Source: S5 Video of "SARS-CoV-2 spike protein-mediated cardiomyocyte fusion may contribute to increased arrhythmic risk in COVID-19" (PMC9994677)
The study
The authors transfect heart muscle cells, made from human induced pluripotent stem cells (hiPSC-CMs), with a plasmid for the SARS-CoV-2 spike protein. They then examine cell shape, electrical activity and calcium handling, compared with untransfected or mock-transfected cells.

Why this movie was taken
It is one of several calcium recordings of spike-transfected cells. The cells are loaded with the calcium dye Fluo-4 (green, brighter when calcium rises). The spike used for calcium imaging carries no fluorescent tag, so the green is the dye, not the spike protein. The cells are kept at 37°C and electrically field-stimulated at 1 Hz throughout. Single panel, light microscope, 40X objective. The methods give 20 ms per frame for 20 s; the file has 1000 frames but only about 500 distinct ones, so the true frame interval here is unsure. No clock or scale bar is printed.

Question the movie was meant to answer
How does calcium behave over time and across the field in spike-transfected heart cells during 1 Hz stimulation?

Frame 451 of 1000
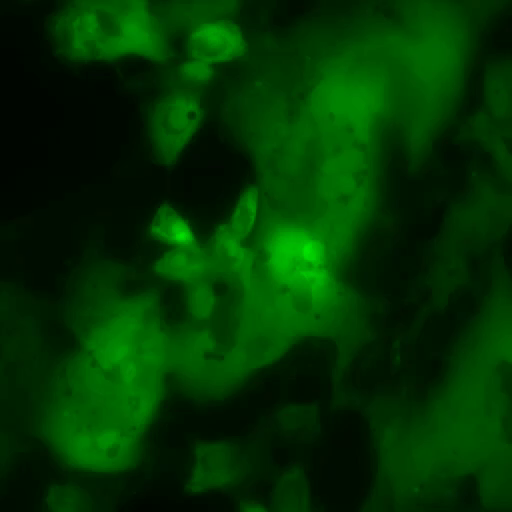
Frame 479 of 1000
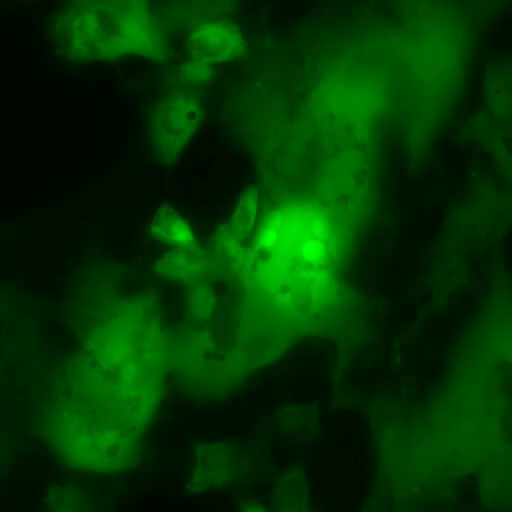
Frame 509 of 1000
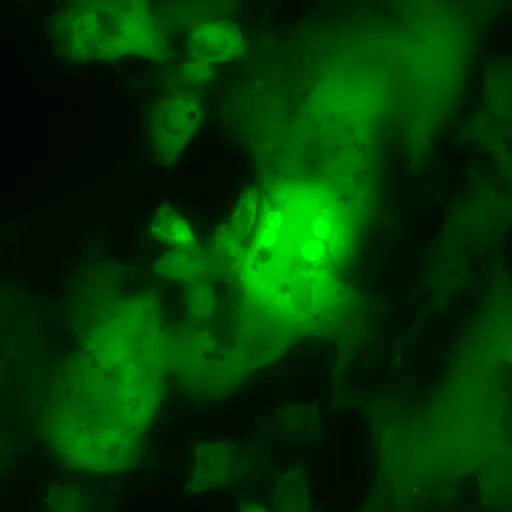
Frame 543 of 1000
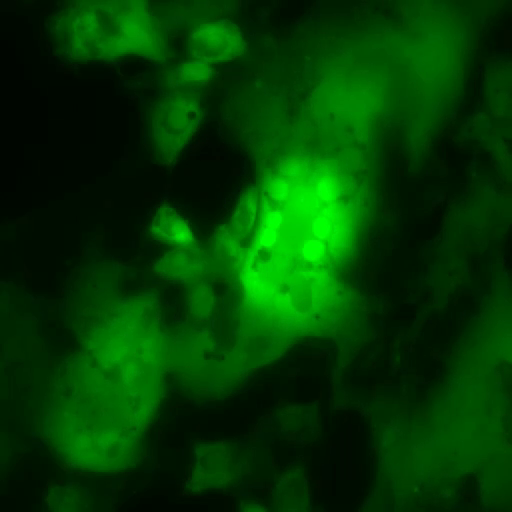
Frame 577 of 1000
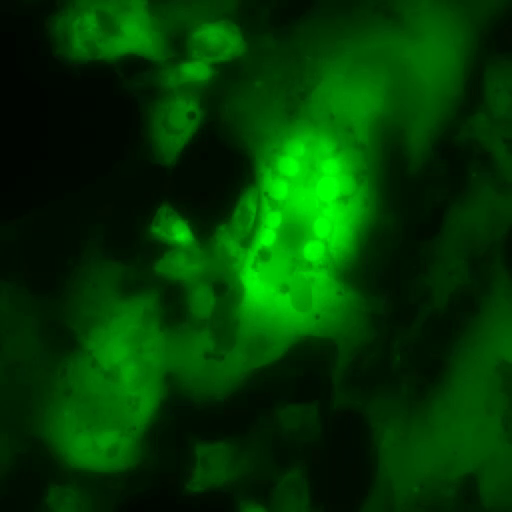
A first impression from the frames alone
One continuous calcium wave lights a dozen or so round bodies, probably nuclei, in two rows that close into an arch. Seen: one smooth front climbs the unit, and round bodies of similar size light up in order (four by frame 509, about ten by 577, about twelve by 603) with no visible halt at a border between them. Known: spike can fuse expressing cells, and earlier notes cite syncytia with clustered nuclei in spike-expressing hiPSC myocytes (PMC8610601). Inference: this may be calcium signalling across a living syncytium, with all the nuclei exposed to one wave. Tightly coupled myocytes, or rounded cells stacked on a sheet, could look similar. Neither membranes nor spike are labelled here.

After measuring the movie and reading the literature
Calcium wave sweeps a spike-fused heart-cell giant
In one recording, a slow calcium wave crosses what is very probably one giant fused heart cell and lights at least 13 round bodies, probably nuclei, in turn; the source paper already reports such waves as 'calcium tsunamis' and stains nuclei in a similar arch.

What cannot be tested comes first. This field has no DNA, membrane or spike label, and gap junctions were not blocked, so fusion of this unit is an inference. The event is one wave in one unit of one movie.

The wave itself is real. Pacing sets the clock at 20 ms per file frame, as the methods say. About 8 s in, calcium rises at a spot low in the central unit that had flickered several times before. The front climbs the unit at a median 31 pixels per second and nears the top about 4 s later. All 13 of 13 clear round bodies brighten as it passes, in two rows that meet in an arch.

Are they nuclei in one cell? Arrival times change only slightly faster at the edges of the bodies than elsewhere (1.64 against 1.52 frames per pixel). A delay of 0.2 s added to every body gives 2.54, so a general halt that long is excluded. A 0.1 s delay gives 1.90, and cannot be excluded given the unevenness of the front. A rounded cell against the unit, another nearby and the sheet below hardly respond. This favours shared cytoplasm but leaves about 10% for tightly coupled separate cells.

One measurement went against me. The bodies seemed to hold calcium longer than the cytoplasm, as nuclei do in single heart cells (PMC6373492). Most are saturated, however. Of the two unsaturated bodies only one lags, and in S4 only 15 of 27 unsaturated detections do. I withdraw the lag.

A similar wave appears in S4, one of the two other spike movies. S3 shows only small local rises, and neither control movie shows a wave.

The paper already tells this story. It names 'calcium tsunamis' that start in one area and slowly cross syncytia, and Fig 4B appears to be stills of this field. Fig 1B shows stained nuclei of a spike-expressing giant cell in a similar arch. Fig 2 shows larger capacitance, and Fig 5 shows tsunamis lost when fusion is blocked. Fig 3 and S1 Table concern action potentials. The S1 Fig graph could not be displayed; its counts are in the text.

Only a small detail remains unsaid in the parts I read: the probable nuclei light in sequence. It follows directly from a wave crossing a cluster of nuclei. What starts and carries the wave is untested here, and the authors say so too. A nuclear dye, a membrane label and lower exposure on the same syncytium would settle what remains.

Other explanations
(a) Tightly gap-junction-coupled separate myocytes: about 10%. For: no membrane label, and short delays of about 0.1 s are not excluded. Against: no 0.2 s halt at body edges, one continuous bright cytoplasm without visible lines, abutting cells almost silent, and the paper's loss of tsunamis without fusion.

(b) Rounded cells or vesicles on a sheet: about 3%. For: no DNA label. Against: bodies rise with local cytoplasm with similar dF/F and stay in place; small dark inclusions, probably vacuoles, look different.

(c) Focus change, scatter or splice: under 1%. Against: the front moves for about 4 s while neighbours stay nearly flat. Glow does soften the right edge.

(d) Wave driven beat by beat by pacing: unlikely but not formally tested. The origin flickered several times before the wave, not clearly in step with the pacing (by eye); the paper itself suggests spark-initiated waves.

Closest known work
PMC9994677 (opened; the source): the nearest. Same wave, apparently the same field, same syncytium reading. Left over: only the visible order in which bodies light, and the speed in pixels.

PMC8610601 (opened in passages): virus or spike fuses hiPSC cardiomyocytes into giant cells with central nuclear clusters; the passages read give no calcium wave.

PMC6373492 (opened in passages): Fluo-4 nuclear transients in rat myocytes lag and decay more slowly than cytoplasmic ones; single cells, no travelling wave across many nuclei. I could not reproduce that lag here in unsaturated bodies.

PMC4405540 and PMC5349585 (abstract openings only): nuclear calcium transients in cardiomyocytes. No nearer paper in checks.

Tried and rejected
Nuclear lag: withdrawn, because it rests on saturated bodies (1 of 2 unsaturated lag in S5, 15 of 27 in S4). Higher dF/F in nuclei: none (P=0.68, and clipped). Halt at bodies: none of 0.2 s or more in general; 0.1 s undecided. Nuclei rising before or after cytoplasm: no consistent offset. Speed in micrometres: no scale. Fall below the starting level after the wave: bleaching cannot be separated.

